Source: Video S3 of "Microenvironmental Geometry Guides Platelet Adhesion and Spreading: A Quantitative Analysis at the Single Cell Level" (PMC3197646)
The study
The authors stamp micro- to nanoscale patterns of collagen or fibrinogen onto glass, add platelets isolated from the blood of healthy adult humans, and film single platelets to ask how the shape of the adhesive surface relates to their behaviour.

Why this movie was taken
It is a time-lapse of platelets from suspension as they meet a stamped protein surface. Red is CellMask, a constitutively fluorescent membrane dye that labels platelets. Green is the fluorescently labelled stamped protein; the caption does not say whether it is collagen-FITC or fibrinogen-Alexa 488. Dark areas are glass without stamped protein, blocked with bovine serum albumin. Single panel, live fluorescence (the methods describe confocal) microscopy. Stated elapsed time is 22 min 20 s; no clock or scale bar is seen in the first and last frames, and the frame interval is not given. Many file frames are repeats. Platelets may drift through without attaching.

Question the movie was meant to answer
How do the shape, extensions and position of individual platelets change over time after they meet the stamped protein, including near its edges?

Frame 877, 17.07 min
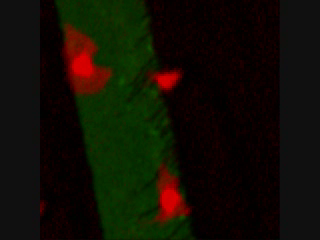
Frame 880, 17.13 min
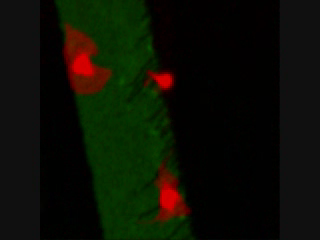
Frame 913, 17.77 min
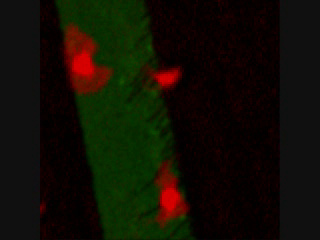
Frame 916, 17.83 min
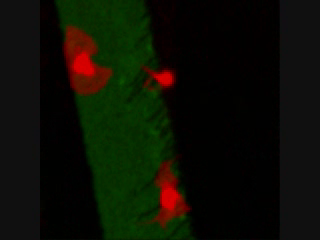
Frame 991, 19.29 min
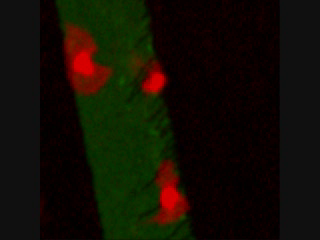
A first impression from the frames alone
The platelet outlines a patch of ligand with a small loop of membrane, then its body moves into that patch. Seen: from 17.13 to 17.83 min the thick body hangs mostly over albumin, with one long and one shorter, bent process on the stripe. By 18.49 min the shorter process looks like a nearly closed triangle around bare protein. By 19.13 min the gap is gone and the bright body sits where the triangle was, mostly on ligand. Minutes of probing are followed by a transfer lasting about 50 s, and the body stays transferred to the end. Inference: two anchored processes joined by a membrane bridge could act as a frame into which cortex and cytoplasm contract or flow. That differs from simple filopodial reeling, in which the body would slide along one thread, and from ordinary spreading, in which the thin sheet fills first and the thick body stays put. Focus steps change how sharp the processes look, but the body's final position persists through later steps.

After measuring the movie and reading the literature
Platelet closes a membrane loop, then fills it
A platelet beside a collagen stripe closed a small ring of membrane on the protein for about a minute and then shifted its thick body over it, but of three platelets seen to close such a ring only this one did so, so nothing shows that the ring guides the move.

The test that decides the claim went against it: of three platelets found to close a persistent membrane loop, one moved its thick body over the loop quickly. The tests for cause (z-stacks, actin and myosin labels, inhibitors) cannot be run on these files.

The observation itself holds. A platelet perched beside the collagen stripe put out a long process with a back-pointing branch, and a second limb from the body side met the branch at about 17.7-17.8 min. The enclosed gap sits on ligand and persists through frames 901-961, found in 13 images with contrast 12-48, against at most 8 on empty stripe. Between 18.24 and 19.13 min the body on ligand rose from 20% to 79% by a straight-line edge, or 31% to 95% by the local edge, and stayed there. The figure depends on where the edge is drawn; the rise does not. No focus step falls in that interval, though summed red rose about 30% as the gap filled, so some settling into focus is possible.

The order weakens the contrast with reeling. The body first moved roughly along the single long process, reaching about half on ligand or more with the gap still open. It then turned toward the lower limb, which brightened before the gap did.

The other two loops differ. In the same movie the resident platelet closed a similar gap (frames 173-203), which later filled at lower brightness than the body while the body drifted about 3.5 px in nearly 3 min. It was already on ligand, so it is a weak test. In Video S1 two filopodia closed a loop (about frames 406-442); it reopened, and the body moved the other way. Platelets in S2 and S4 crossed with no loop clearly seen. S2 could only be judged by eye because green bleeds into red, and S4 has brief weak hits in noisy early frames.

The paper already says platelets move onto patterns along filopodia and that lamellipodia fill between them. Figure 3 shows this platelet unmarked, and its legend wrongly says other platelets never touch the pattern. What remains as new is the description of one transient loop and the timing of one transfer. I found no earlier report, but searched only a small part of the literature.

I read it as filopodium-guided crossing with an incidental loop (about 72%, inferred). Steering by the loop is not excluded for this one platelet (about 6%).

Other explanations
(1) The loop is an anchored frame that steers the body, about 6% (lowered: 1 of 3 loops fits). For: late turn toward the loop, lower limb brightens first, body ends within 2 px of the gap centre. Against: the first half of the crossing runs along one process with the gap open; the S1 body moves away from its loop; the resident shows slow thin-sheet filling. The resident is a weak test because it was already on ligand.
(2) The body hung above the border and tipped or settled into focus, about 14% as main cause. For: summed red up about 30% during filling; elongated, defocused body over albumin before. Against: lateral shift begins at 937-945 with summed red unchanged, no focus step at 937-983, resident steady. A z-stack is needed and does not exist.
(3) The loop is the thick rim of a small lamellipodium with a thin unseen centre, about 7%. For: residual red in the gap, gap near resolution. Against: the limbs grew as separate thin processes.
(4) Noise or focus artefact, under 1% for the loop.

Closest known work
Nearest: PMC3197646 (opened; source): same crossing along filopodia and infill between them. Left as new: the closed loop, and the order and timing of one thick-body transfer (1 event).
PMC4167701 (opened in part): fibroblast lamellipodia overrun filopodial shaft adhesions, with myosin-dependent cycles; same infill idea, other cells, no ligand border and no loop in the passages read.
PMC9139458 (opened in part): human platelet haptotaxis on IgG micropatterns depends on the cytoskeleton; no loop in the passages read.
PMC4776100 (opened in part): filopodia-driven versus lamellipodia-driven platelet spreading; no loop in the passages returned.
PMC7281675 (opened in part): filopodia-to-lamellipodia transition on collagen IV and fibrinogen; no loop followed by body transfer in the passages read.
From memory, untested: growth-cone engorgement between filopodia; the search gave no direct match.

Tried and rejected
A fixed-threshold hole scan was too noisy and was replaced by a gap test with an empty-stripe control and then a persistence scan over all unique images. My first reading that the S1 arch never closes came from sparse sampling; the dense scan shows it closes, and this is corrected here. The scan also finds short runs that are not the same thing: resident frames 79-97 (contrast 13-14), lower platelet frames 161-187 and 691-709 (11-14 px), S4 frames 1-61; these were not followed up as loops. S1 upper-right platelet: scattered brief hits, no clear persistent loop. Loop as product of the 911-915 focus step: rejected, gap enclosed at 901. Body transfer as a focus step: rejected for 937-983. S1 on-ligand fraction not used (unreliable mask). Literature searches for filopodial loops, fusion and engorgement gave no direct match.

